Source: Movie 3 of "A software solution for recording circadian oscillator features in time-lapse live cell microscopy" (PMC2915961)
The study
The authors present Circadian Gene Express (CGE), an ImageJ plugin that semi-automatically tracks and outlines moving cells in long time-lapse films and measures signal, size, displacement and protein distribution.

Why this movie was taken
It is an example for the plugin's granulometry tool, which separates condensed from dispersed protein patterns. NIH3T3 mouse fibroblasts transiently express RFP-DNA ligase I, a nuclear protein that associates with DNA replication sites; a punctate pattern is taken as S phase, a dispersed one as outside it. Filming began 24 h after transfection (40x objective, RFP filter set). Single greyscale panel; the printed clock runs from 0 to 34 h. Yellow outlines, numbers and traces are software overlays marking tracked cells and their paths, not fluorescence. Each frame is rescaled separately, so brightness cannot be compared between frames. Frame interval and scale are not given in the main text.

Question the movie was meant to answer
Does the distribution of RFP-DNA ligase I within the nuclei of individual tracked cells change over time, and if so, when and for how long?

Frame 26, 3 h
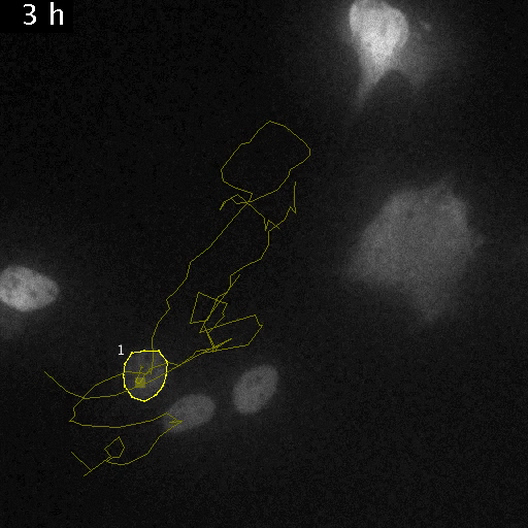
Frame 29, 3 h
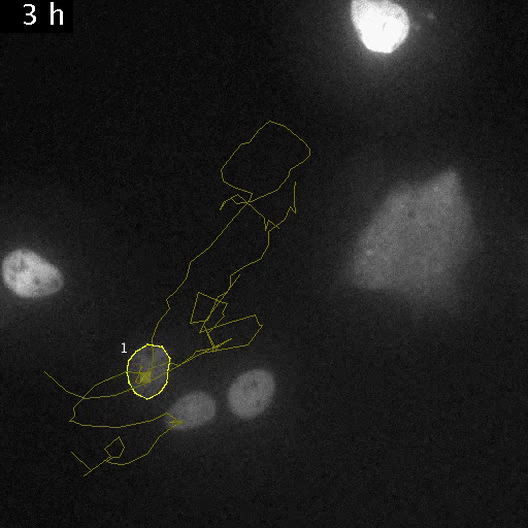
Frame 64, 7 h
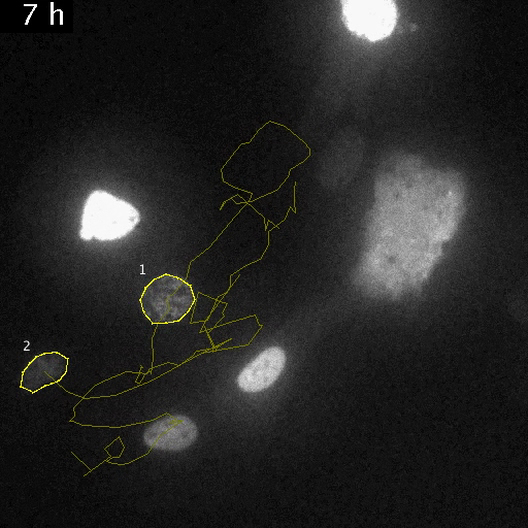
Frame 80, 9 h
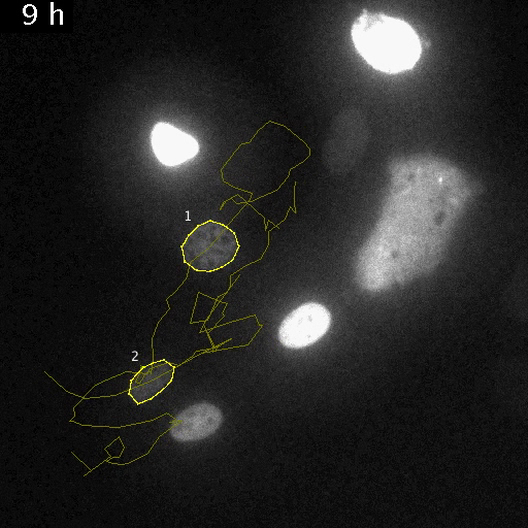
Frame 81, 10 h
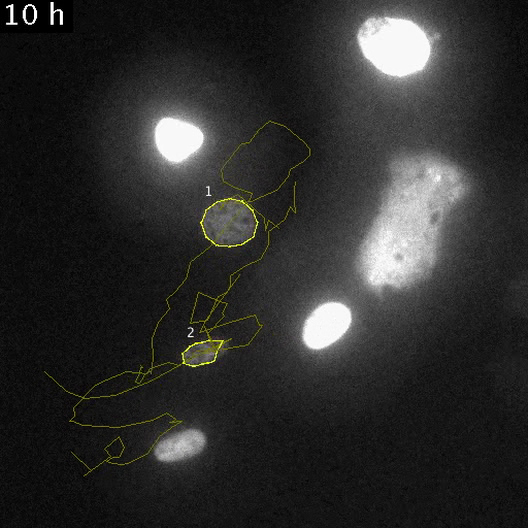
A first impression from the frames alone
Highly expressing nuclei repeatedly spill ligase into the cytoplasm and refill, within half an hour to a few hours. Frames: the brightest cell's body fills with ligase at 3 h, is clear again at 3.5 h, and fills again between about 4.5 and 8.5 h while the nucleus stays visible. Two other bright cells do the same. Established: tagged ligase I is too large for free pore diffusion and carries import signals. Inference: the nuclear envelope ruptures and reseals repeatedly in interphase, in a film meant to show only replication patterns. Export bursts or transient import failure are alternatives.

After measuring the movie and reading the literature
Fibroblast nuclei leak, then refill, without dividing
In a film meant to show DNA-replication patterns, two bright mouse fibroblast nuclei clearly, and a third weakly, lost a tagged nuclear protein into the cell body and took it back within about half an hour to two hours without dividing, which looks like a nuclear membrane tearing and resealing, although no membrane marker was filmed.

The film followed RFP-DNA ligase I foci in three outlined NIH3T3 cells. In three other cells the label leaves the nucleus, fills the cell body and returns: clearly by measurement in two, weakly in the third. No marker of the nuclear envelope was filmed, so the cause is inferred.

Each image is held for four frames, giving 69 time points about 30 min apart. The lower right cell is the only one with an unsaturated, fully visible nucleus. Its nuclear signal falls from 181 to 73 in one step while the cytoplasm/nucleus ratio rises from 0.26 to 1.26; two points later they are 184 and 0.29. A neighbouring nucleus stays at 97-103. The cell's total changes by only 7% at the spill, although it drifts by 9-19% between other points, so conservation is approximate. The top cell fills at 3 h, at about 5-7 h and at about 8-8.5 h, with clipped values. The upper left cell fills visibly at about 4 and 8 h, but its ratio does not exceed its own non-spill range. The ring measure also gave high values at times when the images show no spill, so I rely on it only together with the images.

Mitosis is the ordinary alternative, and the films show what it looks like: a diffuse cell, then small bright daughters. In all three cells here a single nucleus persists or returns. Rim knobs appear in two of three, though not in the best-measured cell, and in the left cell only after the first spill. In Movie 1, one clear case among 36 candidates, carrying an NLS reporter, also fills and refills as a single nucleus. Movie 2 could not be tested.

The best explanation is transient interphase envelope rupture with repair, about 80% for the two clear cells and 60% for the third. A transient transport failure or export burst is about 15% and not excluded.

The source passages read and Figure 4F treat only nuclear foci in cells 1-3. The phenomenon is well known: the nearest paper opened reports about two ruptures per bleb in wild-type mouse fibroblasts, and lamin-deficient fibroblasts recover on a similar timescale. What is left as new is the cell line and the tagged protein, in three cells. Whether ligase load provokes rupture is untested, and the absence of clear spills later, when these cells were brighter, speaks against a simple dose effect. Filming at 1-2 min with an independent NLS reporter and cGAS or CHMP4B, sorted by expression and light dose, would test both.

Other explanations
1) Mitosis (3%). Mitotic breakdown in these films goes diffuse and then yields small bright daughters. Here the outline persists (top, left) or one similar-sized nucleus returns in an angular, spread cell without halving of the total (lower).
2) Display scaling, focus or glare (2% for lower and top; about 10% for left). Reference nucleus steady and sharp cell edges; but left-cell numbers are close to glare.
3) Regulated export burst or transient import block (about 15%). Not excluded by this film. Against it: abrupt near-equal mixing, cell-by-cell timing, knobs in 2 of 3 cells, one NLS-reporter counterpart.
4) New cytoplasmic synthesis or an overlapping cell (<3%): contradicted by the nuclear fall in the lower cell.
5) Dying cells (<5%): the same nuclei refill and stay bright for hours; debris near the top-left bright cell after about 23 h leaves its late fate open.

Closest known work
Nearest: PMC13761373 (opened). NLS-GFP in wild-type mouse embryonic fibroblasts: nuclear blebs rupture repeatedly (2.2 +/- 0.3 per bleb). Same: mouse fibroblasts, repeated spill and refill, knobs. Differs: NLS-GFP rather than ligase I, not NIH3T3, bleb mostly first. Left as new: only the cell line and tagged protein, in 3 cells.
PMC4962089 (opened): Lmna-knockout fibroblasts, NLS reporter, recovery half-time 54 +/- 44 min; same signature and timescale, lamin loss differs.
PMC7529418 (opened): review of rupture and repair cycles in lamin-deficient cells, citing De Vos 2011 and Vargas 2012.
PMC8657813 (opened): HT1080 ruptures scored by abrupt nuclear NLS-reporter loss and recovery.
PMC11888350 (opened): rupture of fibroblast blebs by NLS-GFP spilling.
PMC3342953 and PMC3585029: tried, not available.
Searches on ligase I with rupture and on NIH3T3 rupture gave no direct match; absence from this open subset is weak evidence.

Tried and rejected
Automated dip detector on Movie 3: strict setting found the lower-cell event but missed the top and left ones; the top t6 event appeared only at the loosest setting, among many false hits from overlay, movement and blur; not used for rates. First Movie 1 runs used the near-empty blue channel and are void. Movie 2 search gave no output. Late diffuse events around cells 1 and 2 (t53, t62) look like mitoses. The large cell at right, filled throughout, was not counted. Two cells were spilling at t13; too few to test for a shared trigger.

